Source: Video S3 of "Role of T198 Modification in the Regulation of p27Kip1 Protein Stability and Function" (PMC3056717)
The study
The authors change the last amino acid of the cell-cycle inhibitor p27, threonine 198, in cultured cells and test what this does to the protein's stability, to cell proliferation and to cell motility.

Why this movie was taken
It is part of a set following single cells on fibronectin while they express different p27 mutants. Here U87MG human malignant glioma cells were transfected with p27 T198E, in which glutamic acid mimics a phosphorylated threonine, fused to EGFP. One day later they were plated on fibronectin-coated glass-bottom dishes. Green shows the EGFP-p27 T198E fusion protein, over a grey image of the cells; cells without green are presumably untransfected (not stated). The caption assigns this movie to cells with the fusion protein in the cytoplasm; another movie in the set covers the nucleus. Single panel, 63x glycerin objective, one image every 2 min for 2 h (61 frames). No clock or scale bar is visible in the frames seen.

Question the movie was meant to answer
How do cells with this p27 mutant in the cytoplasm behave and move after plating on fibronectin?

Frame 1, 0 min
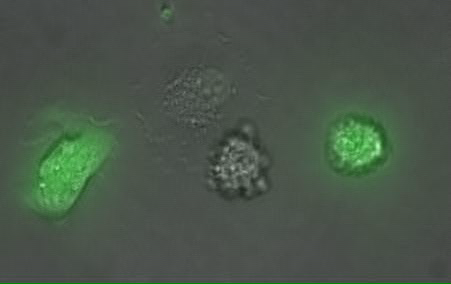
These U87MG glioma cells are settling onto fibronectin, where integrins normally grip the matrix and signal through Rac and Rho GTPases to spread the cell and then drive its movement by actin protrusion and actomyosin contraction. In the nucleus p27 restrains cyclin-CDK complexes, but from other work, cytoplasmic p27 can also bind RhoA and the microtubule regulator stathmin, and so influence contractility and migration. The T198E mutant mimics phosphorylation at the last residue, a modification linked elsewhere to p27 stability and cytoplasmic retention. The movie asks how cells carrying it there behave.

The neighbours are at very different stages of attachment. One expressing cell is elongated, with faint EGFP-p27 beyond its thick body that may mark a thin protrusion or out-of-focus blur. The other is still round and compact, so it has probably barely spread. Of the two cells without EGFP, one is so flat that its granular cytoplasm and a probable nucleus with nucleoli show through, while the other is rounded and knobbly with blebs, either weakly attached, strongly contractile or dying. EGFP-p27 fills both expressing cells without a clear dark nucleus, but cytoplasm above and below a nucleus in such thick cells could hide its exclusion. Movement cannot yet be judged.

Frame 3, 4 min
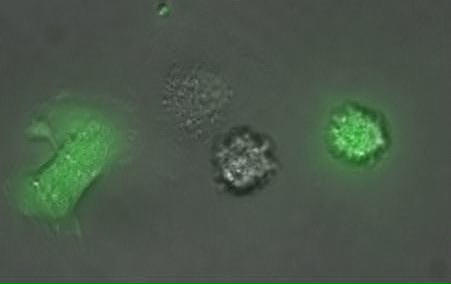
The elongated EGFP-p27 cell is actively spreading: its upper end broadens into a thin, EGFP-filled apron, and a separate fan-shaped flap stands out beside the thick body by 4 min. That supports a real protrusion over the blur considered earlier. Such sheets are usually built by Rac-driven, Arp2/3-branched actin and stabilised by new integrin contacts. Fine fibres now trail from the opposite end, which has hardly retreated, so they could be filopodia or retraction fibres. The body's weaker EGFP probably reflects flattening or a focus shift, since the flat neighbour's nucleus also blurs, rather than p27 loss.

The round expressing cell stays compact, but its edge turns bumpy and angular, suggesting an active cortex without spreading. The EGFP-negative rounded cell replaces its large blebs with smaller bumps within 2 min, as expected when actomyosin pulls blebs back in. Its cortex is therefore active, though early apoptosis remains possible. Neither clearly migrates, so cytoplasmic p27 T198E alone cannot explain the expressing cells' difference.

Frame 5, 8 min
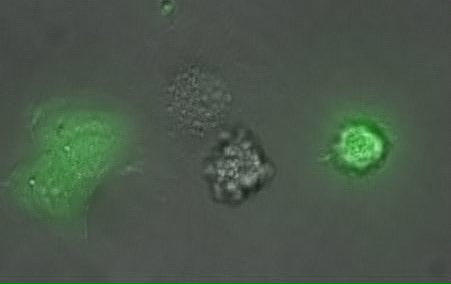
The elongated EGFP-p27 cell keeps flattening onto fibronectin while rebuilding its edge. Its thick, sharp-sided body becomes broader and lower in contrast by 8 min, and the dimmer EGFP-p27 fits a thinner cell, though focus may contribute. The fan-shaped flap is gone by 6 min as curved ruffles appear along the upper margin, so that flap was probably not firmly anchored as I had suggested. Ruffles typically form where actin pushes membrane faster than integrins secure it. Thin processes now extend from both flanks, and the opposite end still has not retracted, so this is spreading rather than directed migration.

The round EGFP-p27 cell becomes smoother and more compact and shifts by a fraction of its diameter, probably rocking on few adhesions. A short process, perhaps a filopodium, appears at its side by 8 min. The EGFP-negative rounded cell changes outline and forms large bulges again, so blebbing is cycling rather than subsiding, though this still cannot rule out apoptosis.

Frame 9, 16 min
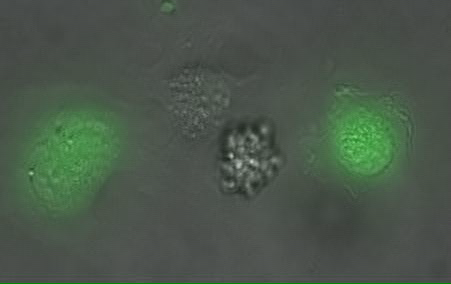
The round EGFP-p27 cell has now begun to spread on fibronectin. By 10 min a thin, ruffled skirt surrounds its still-domed body, and it widens on several sides through 14 min while the body broadens and loses its refractile rim. Early spreading of this kind usually reflects integrin engagement driving Rac- and Arp2/3-dependent actin outward, with cortical tension relaxing. The short process at 8 min was therefore probably an early part of this spreading. By 16 min the ruffles stand out most along the upper and outer margins, but the body has barely moved, so polarity is at most emerging. EGFP-p27 still fills the body without a clear dark nucleus.

The elongated cell's thin margins come and go, then its body looks more compact and its EGFP brighter by 16 min. That suggests partial retraction, though focus may contribute. The EGFP-negative rounded cell keeps remodelling its blebs and shifts abruptly between 14 and 16 min without a visible lamella, more like rolling on weak attachments than crawling.

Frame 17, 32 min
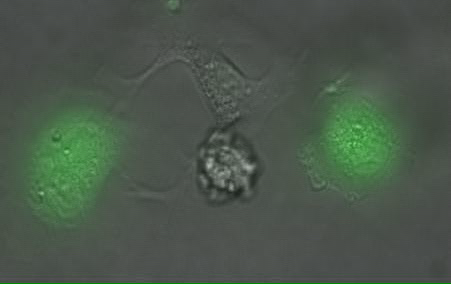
The EGFP-negative flat cell reshapes most, pulling its free edges inward between sites that still hold fibronectin. A concave arc is clear on its upper margin and another is forming on its lower flank by 18–20 min; both deepen, and by 32 min its granular body has narrowed around a nucleus that shifts only slightly, leaving long arms behind. Such arcs typically form when actomyosin tension draws in a free edge between integrin adhesions, so Rho-driven contraction probably outweighs protrusion here, though light stress could contribute.

Its lower process meets the blebbing cell, which keeps remodelling its blebs, stretches toward that strand at 30 min and is rounder again by 32 min. The blebbing cell may be tethered or tugged, but simple overlap is possible.

The once-round EGFP-p27 cell keeps a broad skirt, but its ruffles jump from flank to flank and its body hardly moves. This weakens the polarity I suggested at 16 min: it protrudes without a lasting front. The elongated EGFP-p27 cell also stays in place, so neither expressing cell has yet migrated appreciably.

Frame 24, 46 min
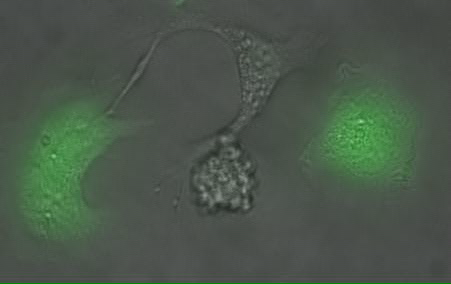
The elongated EGFP-p27 cell is now polarising. Its inner flank caves in steadily from 34 min and is deeply concave by 46 min, with drawn-out corners still attached, while the opposite edge stays convex. Its two bright granules do not move together: the upper one shifts toward the convex side, while the lower one travels along the cell into its lengthening lower end. The cell is therefore bending and stretching more than moving as a whole. This probably reflects actomyosin contracting a rear between adhesions, with slower protrusion opposite. So cytoplasmic p27 T198E does not abolish contractile shape change here.

The EGFP-negative flat cell keeps hauling its body away from the blebbing cell. One arm thins to a taut strand ending beside the elongated cell, and the tail stretches into a neck. Its far process shrinks to beaded strands, probably retraction fibres, beyond the blebbing cell, which is not towed along. That favours overlap over the tug I suggested, though contact remains possible.

The other EGFP-p27 cell still switches ruffles from flank to flank, with little net movement, and the blebbing cell keeps remodelling.

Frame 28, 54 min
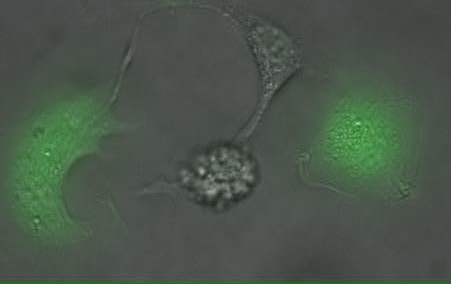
The elongated EGFP-p27 cell is now moving, slowly: its inner flank keeps retreating, its granules shift the same way and its convex edge creeps outward, so the cell translocates instead of only caving in. The flank's smooth arc deepens between anchored corners, with a second small scallop from 50 min, as expected when actomyosin tension draws in free edge between adhesions. A fine branched strand in the vacated space at 54 min may be a retraction fibre or another cell's process.

The EGFP-negative flat cell hauls its body farther away, drawing its arm and tail into thinner, tauter strands while its outer process shortens. Beyond the blebbing cell, the beaded strands give way to a branched process that reaches farther by 52 min, so shrinkage there was not final. It lines up with the flat cell's tail, suggesting renewed protrusion, but the blebbing cell bulges over it by 54 min and could own it.

The other EGFP-p27 cell's ruffles keep switching margins while its body stays put, so cytoplasmic p27 T198E does not impose one migration state.

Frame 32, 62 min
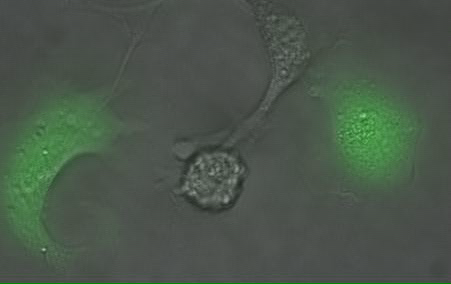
The blebbing EGFP-negative cell is calming its cortex: large bulges gather on one flank at 58 min, and by 60–62 min its outline is smoother with fine spikes on the opposite side. Fewer blebs suggest stronger membrane–cortex attachment or lower actomyosin pressure, and the spikes may be early adhesive processes. That makes late apoptosis less likely, but does not exclude it. The branched process beyond it fades by 60 min, so that protrusion did not last. The flat cell's tail broadens into a thin veil beside it, with a new bulb whose owner is unclear, while the flat cell's body keeps moving away.

The elongated EGFP-p27 cell keeps translocating. Its rear arc deepens as its convex edge creeps outward, and its lower corner extends, stretching it into a crescent.

The other EGFP-p27 cell loses its lower inner ruffles, protrudes briefly toward the flat cell at 60 min, and becomes oval. Its granules shift only slightly, so stable polarity remains unproven.

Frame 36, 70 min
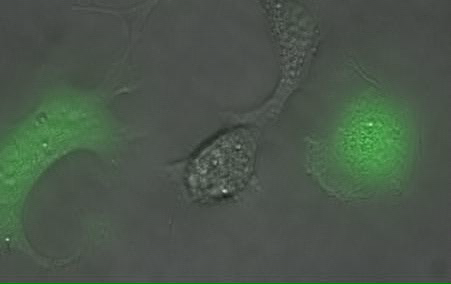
The elongated EGFP-p27 cell is translocating unevenly, pivoting around its upper end. Its rear and lower granule swing outward fastest between 62 and 64 min, then slow, while an upper granule barely moves. Adhesions probably still hold the upper end while contractility frees the lower flank. A thin rim and faint EGFP patch beyond the receding body suggest a membrane tail still attached.

The formerly blebbing EGFP-negative cell is beginning to spread. Its remaining bulb disappears by 66 min, then its body turns oval, broader and less refractile, with thin processes on both sides by 70 min. This fits integrin adhesion relieving cortical rounding and makes apoptosis unlikely.

The flat cell's arm ends in a webbed veil at 68 min and a small ruffle beside the elongated cell at 70 min, suggesting renewed protrusion, though ownership is uncertain. The other EGFP-p27 cell switches ruffles between margins before unfurling a broad lower inner lamella. Its body scarcely follows, so protrusion and translocation remain uncoupled.

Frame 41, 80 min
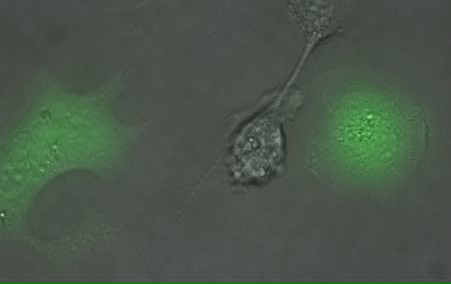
The flat EGFP-negative cell is contracting its tail toward complete release. Its broad neck thins gradually, then draws into a taut strand at 78–80 min as the body pulls away, probably because actomyosin shortens a rear whose adhesions still hold.

The formerly blebbing cell reverses its spreading: it becomes knobbly and refractile at 74–76 min and shifts toward the neck, fastest at 72–74 min, leaving a probable retraction fibre. Attachment to the tail now looks more plausible than I argued at 46 min, but the cell stalls as the strand stretches further, so steady towing is unlikely. Thin sheets around the strand at 78–80 min may be its renewed protrusions.

The elongated EGFP-p27 cell's outward drift falters. Its rear arc retreats until about 76 min, then partly refills, while EGFP-filled upper corners sharpen between new scallops, suggesting tension redistributed among adhesions. The other EGFP-p27 cell moves ruffles from upper to lower inner to outer margins, with its body nearly stationary.

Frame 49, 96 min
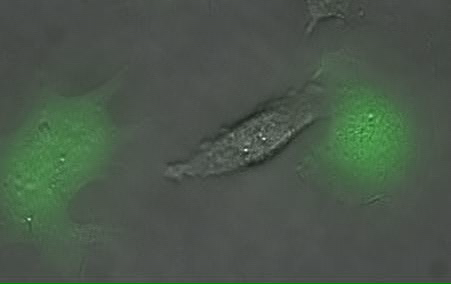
The EGFP-negative cell that once blebbed now spreads along a single axis, after one more failed attempt. It loosens into a broader, less refractile, ragged body by 82–84 min, rounds up again abruptly at 86 min and stays compact and refractile through 88 min with processes on opposite sides, then stretches into a spindle between 90 and 96 min. One end extends along the path of its earlier retraction fibre; the other reaches the second EGFP-p27 cell's margin, where contact or overlap is unclear. Spreading and cortical rounding therefore alternate until opposed adhesions probably let actin extension win.

The flat cell's tail strand thins, looks uneven at 94 min and is gone by 96 min, leaving a short stump on a body now mostly out of view, consistent with tension-driven release. Because the spindle began elongating beforehand, release did not trigger it.

The elongated EGFP-p27 cell reverses. Its lower granule moves back inward, fastest after 90 min, as the lower flank refills the rear arc and one upper corner retracts, so its polarity was not durable. The other EGFP-p27 cell still shifts ruffles around a stationary body.

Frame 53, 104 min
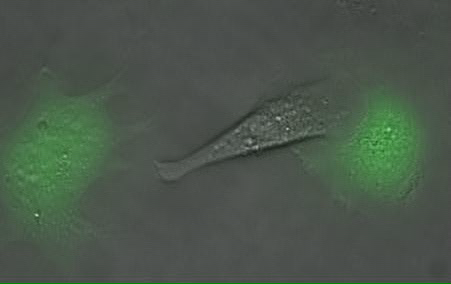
The EGFP-negative spindle is polarising. Its narrow end stays knobbly and shortens briefly at 98 min, then thins into a smooth stalk by 102 min and flares into a foot at 104 min. Its other end broadens into a flat sheet toward the second EGFP-p27 cell, and its granules shift the same way. Actin protrusion and new adhesions are probably replacing the blebbing cortex at both ends, with the broader one leading.

The second EGFP-p27 cell's body, nearly stationary until now, moves away from the spindle, mostly from 100 to 104 min. The flank facing the spindle flattens, but apart from a flicker at 100 min its EGFP is no brighter at 104 min than at 96 min, so the body is being displaced and reshaped without clear thickening yet. A thin lower inner sheet stays behind and ruffles appear on its lower outer margin. Contact-triggered repulsion is possible, but so are pushing or a spontaneous shift.

The elongated EGFP-p27 cell refills its rear arc by 104 min as its lower granule moves inward, extending its reversal. The flat cell's stump retracts by 98 min, as expected after its rear released.

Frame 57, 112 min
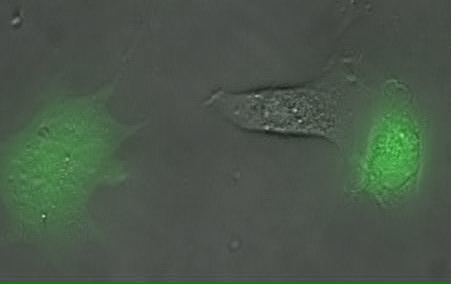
The EGFP-negative spindle releases its rear and moves toward its broad front. Its stalk and foot, which I read as gaining adhesions at 104 min, vanish into a blunt end by 106 min, and the granules jump forward in that same interval. Rapid release of tension against a weak attachment fits best. The cell then probes rearward again with a small process, tapering by 112 min, while its front fans into a thin sheet with ruffles on its upper corner.

The second EGFP-p27 cell keeps giving way and now thickens. Its facing flank hollows while ruffles flip between upper and lower margins, and its body narrows by nearly a fifth as peak EGFP rises by about a quarter in two steps, at 104–106 and 110–112 min, with little change in total signal. In the second step its lower inner sheet collapses into ruffles. Contraction that thickens the cell fits better than more p27. The first step coincides with the spindle's lurch forward, which strengthens the case for contact-triggered repulsion or pushing, though contact is not resolved.

The elongated EGFP-p27 cell continues its reversal, extending two pointed processes from its former rear, the lower one ruffling by 112 min. The scallops between them suggest protrusion and tension now share that edge.

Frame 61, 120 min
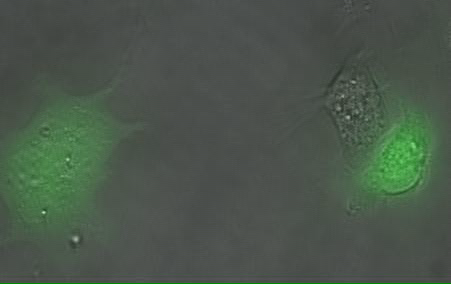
The EGFP-negative spindle releases its rear a second time and turns its long axis. Its tail tapers at 114 min, then the body jumps toward the second EGFP-p27 cell by 116 min, becoming compact and refractile with fine retraction fibres behind. Stored actomyosin tension probably overcame the rear adhesions. It then respreads, narrowing at both ends roughly perpendicular to its path, perhaps because the neighbour blocks forward protrusion.

The second EGFP-p27 cell shifts slightly away, mostly at 114–116 min, but then sends a faint EGFP-filled sheet along its lower inner side and remains against the spindle. This weakens the contact-repulsion reading from 112 min; overlap or adhesion is possible.

The elongated EGFP-p27 cell's reversal stalls: its lower process retracts by 114 min, the middle one persists and its granules barely move. Over two hours the elongated EGFP-p27 cell ends close to where it began and the other about half a body length from its start, nearly all of it since 98 min beside its neighbour. The EGFP-negative cells travel more than twice as far, but four cells cannot attribute that to p27 T198E.

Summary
These U87MG cells grip fibronectin through integrins, probably pushing their edges out with Rac-driven actin and pulling their rears in by actomyosin contraction. A cell travels only when front and rear stay coordinated. The elongated EGFP-p27 T198E cell spread early, then hollowed one flank from 34 min, formed a crescent that crept outward by 62 min (its outer side partly leaving the field), and refilled that rear from about 76 min to end near its start. The round EGFP-p27 cell spread from 10 min and moved its ruffles from margin to margin around a nearly stationary body. It shifted mainly after 98 min, beside an arriving neighbour, and ended compact and brighter.

The flat EGFP-negative cell contracted from about 18 min, moved away on a thinning tail, lost that strand by 96 min and left the field. The blebbing EGFP-negative cell calmed at 60–62 min, rounded again at 74–76 and 86–88 min, became a spindle by 96 min, and advanced in jumps as its rear released at 104–106 and 114–116 min.

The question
The movie answers partly. Both EGFP-p27 T198E cells attach, spread, ruffle and contract, but neither sustains directed migration. One shifts and reverses (0, 62, 96 and 120 min); the other stays nearly in place until 98 min and ends about half a body length away (0, 96 and 120 min). Both EGFP-negative cells travel more than twice as far.

This agrees with the authors' captions, which say cytoplasmic T198E inhibits motility, nuclear T198E does not, and added stathmin abolishes the inhibition. In their companion movie, one cell with nuclear T198E crosses about two to three nuclear diameters in 40 min, although its neighbour moves little over that time. Still, two cells of each kind with different starting states cannot prove a mutant effect, and this movie has no wild-type p27 or EGFP-alone control. EGFP spreads across the cell bodies here instead of being confined to compact oval nuclei as in that companion movie, so cytoplasmic p27 is very probably present, but exclusion from the nucleus is not shown.

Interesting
First, the round EGFP-p27 cell moved ruffles between margins for over an hour without its body following. In other work, T198 phosphorylation regulates p27 binding to stathmin and impairs its microtubule-destabilising activity, an anti-migratory effect, whereas cytoplasmic p27 acting on RhoA increased motility in breast cancer cells (PMC6442415). A stathmin effect on microtubules could therefore weaken stable polarity here. The uncoupling is clear, its cause very uncertain. Imaging microtubules with RhoA and Rac biosensors in cells expressing T198E, wild-type p27 or EGFP alone, with and without stathmin, would test it.

Second, an EGFP-negative cell went from cycling blebs, through repeated spreading and rounding, to adhesive, polarised movement, which argues strongly against apoptosis. Falling cortical tension or stronger membrane–cortex attachment could drive the change; I am confident of the switch, not the mechanism. Imaging myosin, ezrin and paxillin while varying fibronectin density or inhibiting ROCK would separate these.

Third, the round EGFP-p27 cell moved away from about 98 min and thickened from 104 min as the spindle arrived, yet remained against it at 120 min. This may be partial contact repulsion, pushing or coincidence; confidence is low. Membrane labels and many encounters, compared with isolated cells, would help.

